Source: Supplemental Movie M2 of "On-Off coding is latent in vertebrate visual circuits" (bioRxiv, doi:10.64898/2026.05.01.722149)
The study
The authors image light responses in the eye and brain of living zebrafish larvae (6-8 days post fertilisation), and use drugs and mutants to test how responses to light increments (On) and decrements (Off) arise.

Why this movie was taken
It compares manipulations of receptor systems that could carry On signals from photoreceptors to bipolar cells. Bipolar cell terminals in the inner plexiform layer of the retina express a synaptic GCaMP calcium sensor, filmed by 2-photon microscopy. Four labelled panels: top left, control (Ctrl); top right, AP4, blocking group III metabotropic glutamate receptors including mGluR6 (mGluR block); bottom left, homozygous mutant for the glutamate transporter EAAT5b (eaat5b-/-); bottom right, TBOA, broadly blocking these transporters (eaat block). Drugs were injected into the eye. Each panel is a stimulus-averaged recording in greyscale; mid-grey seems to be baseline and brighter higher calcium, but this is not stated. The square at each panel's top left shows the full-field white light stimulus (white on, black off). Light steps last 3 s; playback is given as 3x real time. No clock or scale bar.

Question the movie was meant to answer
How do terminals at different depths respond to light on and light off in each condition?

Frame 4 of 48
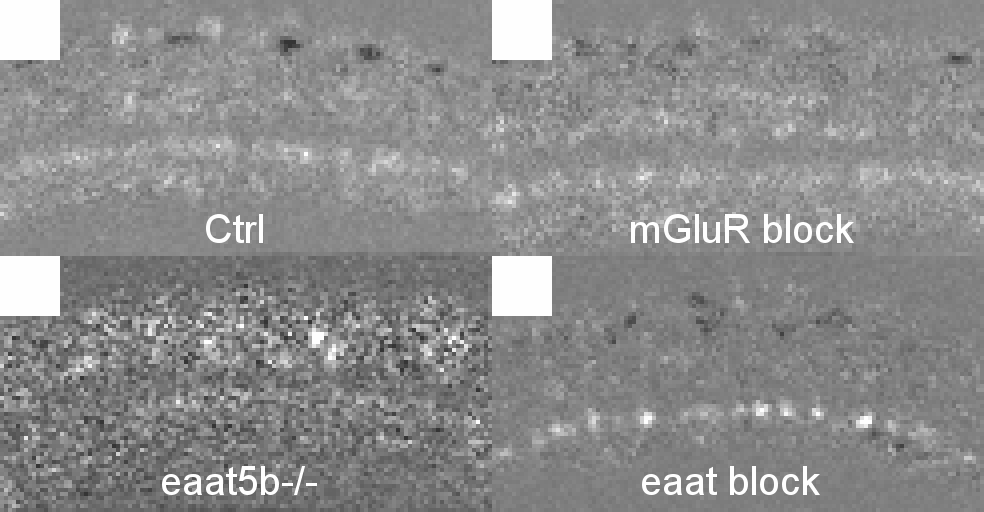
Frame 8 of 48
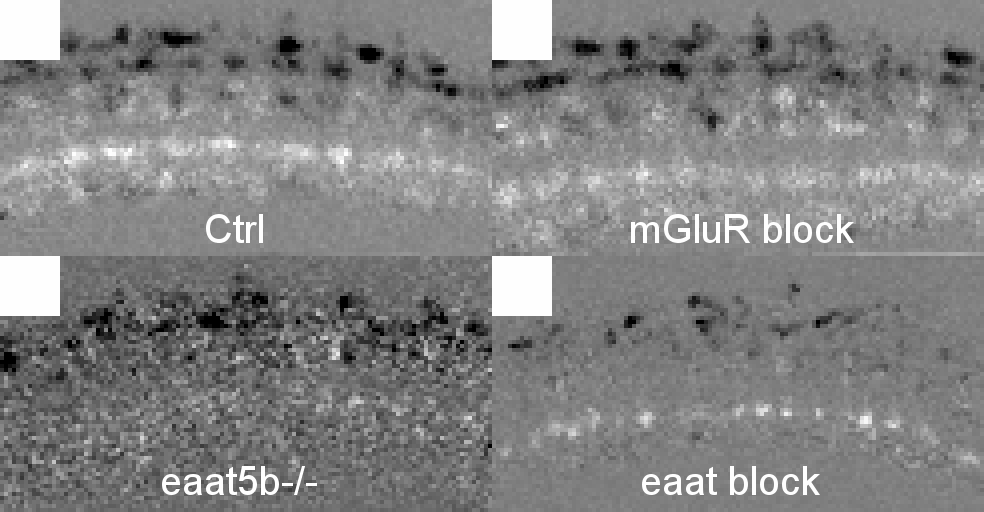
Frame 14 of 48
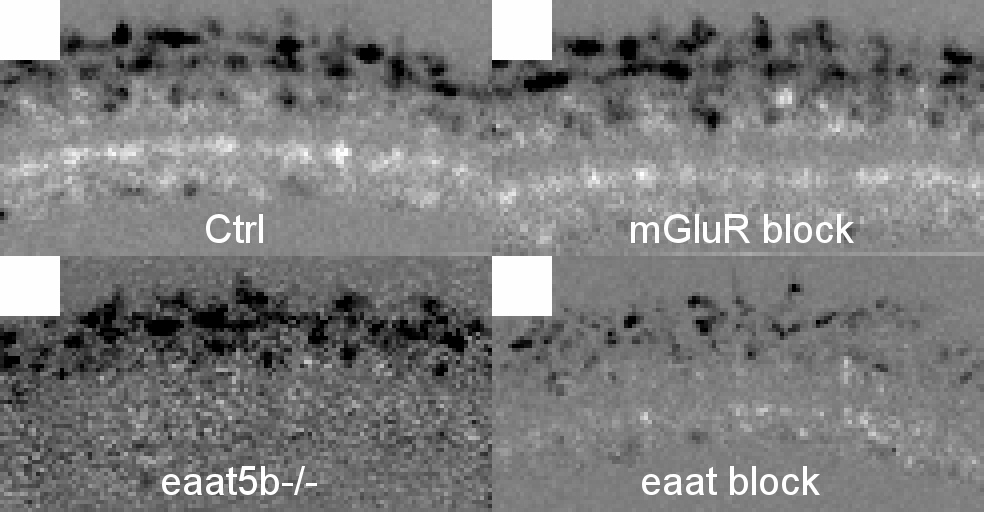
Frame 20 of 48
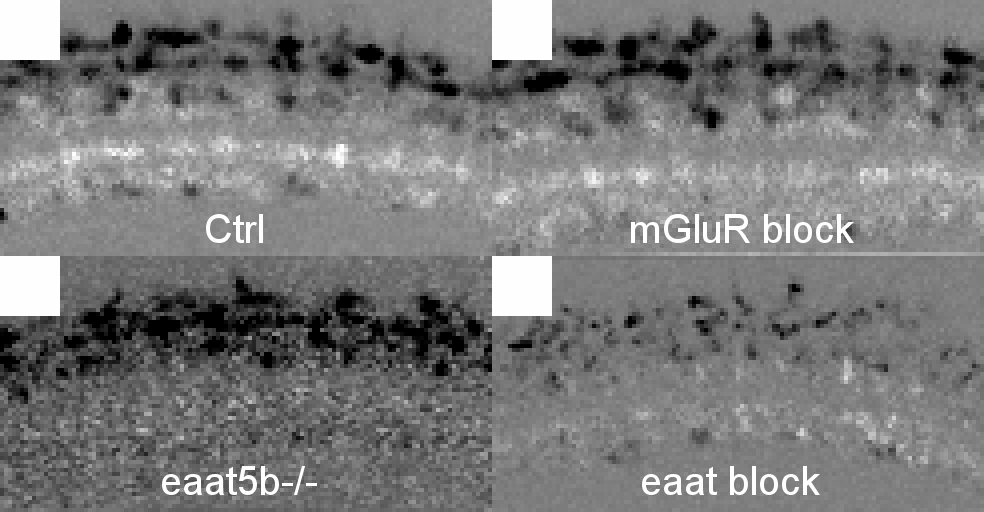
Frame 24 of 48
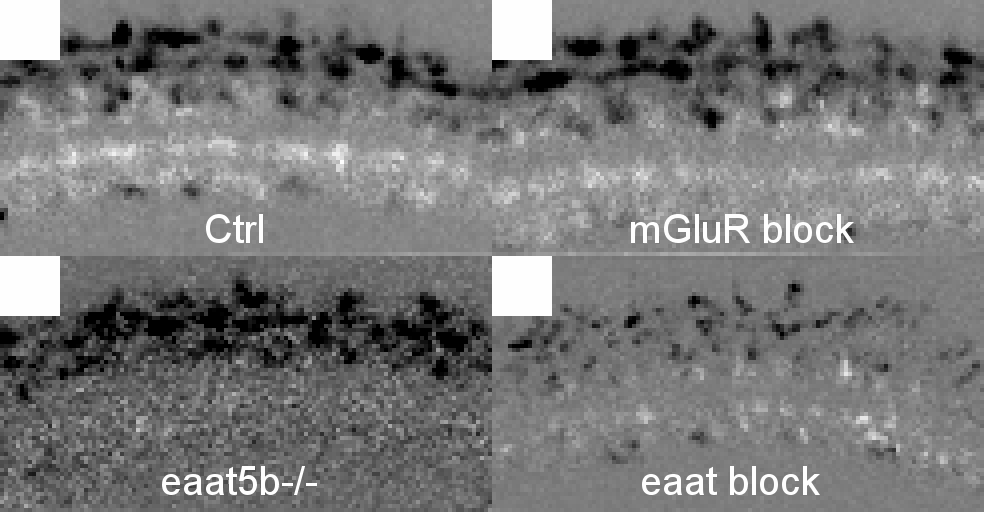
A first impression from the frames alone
Small residual On signal survives without EAAT5b. Seen: a faint row rises around frames 4-8. The same depth turns faintly dark around frames 28-30, and a thin dark line appears by frames 45-47. Single boutons are not resolved. Inference: a second inverting input (mGluR6, or another transporter) remains. The polarity reversal with the stimulus argues against fixed pattern noise, but the line could be sharpened by slight movement.

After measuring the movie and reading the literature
Weak light-on signal remains in transporter mutant
In the one fish shown without the transporter EAAT5b, the retinal layer that normally brightens at light-on still does so weakly; the paper already plots such leftover responses and calls them 'nearly abolished'.

Bipolar cells that brighten at light-on need a sign-inverting glutamate sensor. The preprint argues that in larval zebrafish this is mainly the transporter EAAT5b, not mGluR6. The first reader saw a faint On row surviving in the EAAT5b mutant and inferred a second inverting input.

What cannot be settled comes first. The movie holds one mutant recording, no drug on the mutant, no double mutant and no single trials. The mechanism is therefore untested, and no other movie contains the mutant (0 of 3).

The row itself is real in that recording. After flattening the retina and averaging along depth, one band four native pixels thick lies at the control's main On depth. Relative to its flanks it climbs from 1.7±2.2 grey levels in frame 1 to 13.4±1.7 in frame 5, sags to about 5, and drops to -10.5±1.6 at frame 29. Early light exceeds late dark in 19 of 20 column blocks, 15 of 20 rise from frame 1, and 18 of 20 fall at light-off. With the text label excluded, the initial signal is 16.7 against at most 3.1 below the terminals; the sustained part is only 10.1 against 4.4.

Several measurements limit this. The background moves 8.8 levels with the light, and against it the sustained part is not distinguishable from zero. Boutons are not resolved. The thin line at frames 45-47 is no darker as a stratum than just after light-off, and its fine ridge is post-hoc. Normalisation may create some of the dark phase. Whole-picture shifts are excluded by a test that recovers an imposed half pixel, but tissue movement before averaging is not.

The paper already contains the result. On responses were 'nearly abolished', and Fig. 3I plots a remaining mutant On fraction of about 18% and 6% in two mid-depth bins, with some of five fish above zero in Fig. 3H and others at or near zero. Fig. 4 re-plots only the new Off responses.

The likely cause is anticipated by the nearest paper opened, Niklaus 2024: larval eaat5b mutants keep most of the b-wave, eaat5b/eaat7 doubles lose much more, and the rest was ascribed to joint EAAT and mGluR6 signalling. EAAT7 or mGluR6b is plausible; an amacrine-mediated signal is untested.

The only possibly new detail is shape: sustained over initial is 0.63 in the mutant and 0.65 with TBOA, against about 1.07 in control and AP4. With one recording each, a reference-dependent mutant value and an initially peaked control trace in Fig. 2D, this is only a lead.

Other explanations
1. Light leak, display offset or normalisation: background does move +8.8, but the initial band survives subtraction of background and of either flank. ~5% as full cause; it could account for the sustained part against top background.
2. Sample motion: a positive control recovered an imposed 0.5 native-pixel shift exactly in 4/4 frame pairs, and the real sequence shows no whole-image shift above 0.05 px. This excludes shifts of the displayed picture, not tissue movement in raw trials before averaging and normalisation, which cannot be tested here. The single-signed profile at On depth argues against it. ~5%.
3. Dark phase made by normalisation around a mean: partly likely, so the polarity reversal is weaker evidence than the reader thought; the fall within frames 26-29, after light-off, is not explained by it.
4. Amacrine-mediated On signal (light silences Off cells, lifting inhibition on deep terminals) rather than a second receptor: untested, ~25%.
5. Residual EAAT5b protein: published mutant lacks EAAT5b staining; same allele not verified. ~5%.

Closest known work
Nearest: PMC11288666 (Niklaus 2024; opened, passages). Same: On signal survives loss of EAAT5b in larvae; the remainder in eaat5b/eaat7 doubles is ascribed to joint EAAT and mGluR6 signalling. Differs: ERG at 5 dpf, far larger residual, no terminal imaging.
PMC12585175 (Garbelli 2025; opened, passages): same mutants, modest spectral ERG reductions and behaviour; no terminal imaging.
PMC11536201 (Haug 2024; opened, passages): mglur6b knockout loses most of the b-wave; residual ascribed to EAATs.
PMC4848346 (not opened, abstract only): amacrine circuits shape sustained bipolar output.
Left as new: nothing established. Terminal-level residual On is already in the preprint's Fig. 3; only its possible transient shape is undescribed.

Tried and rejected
First depth null below the terminals: contaminated by the constant white label and NaN edges; redone without those columns. Phase correlation: at first judged uninformative; its positive control then worked for imposed 0.5 px shifts (the script then stopped on an unsupported option, so 1 and 2 px were not tested). Bouton-level match of rise and fall: r=-0.08, no bouton claim. Late thin line as a separate event: rejected. Repeat in other movies: no mutant panel. Mutant-to-control amplitude percentage: rejected, panel scaling unknown.

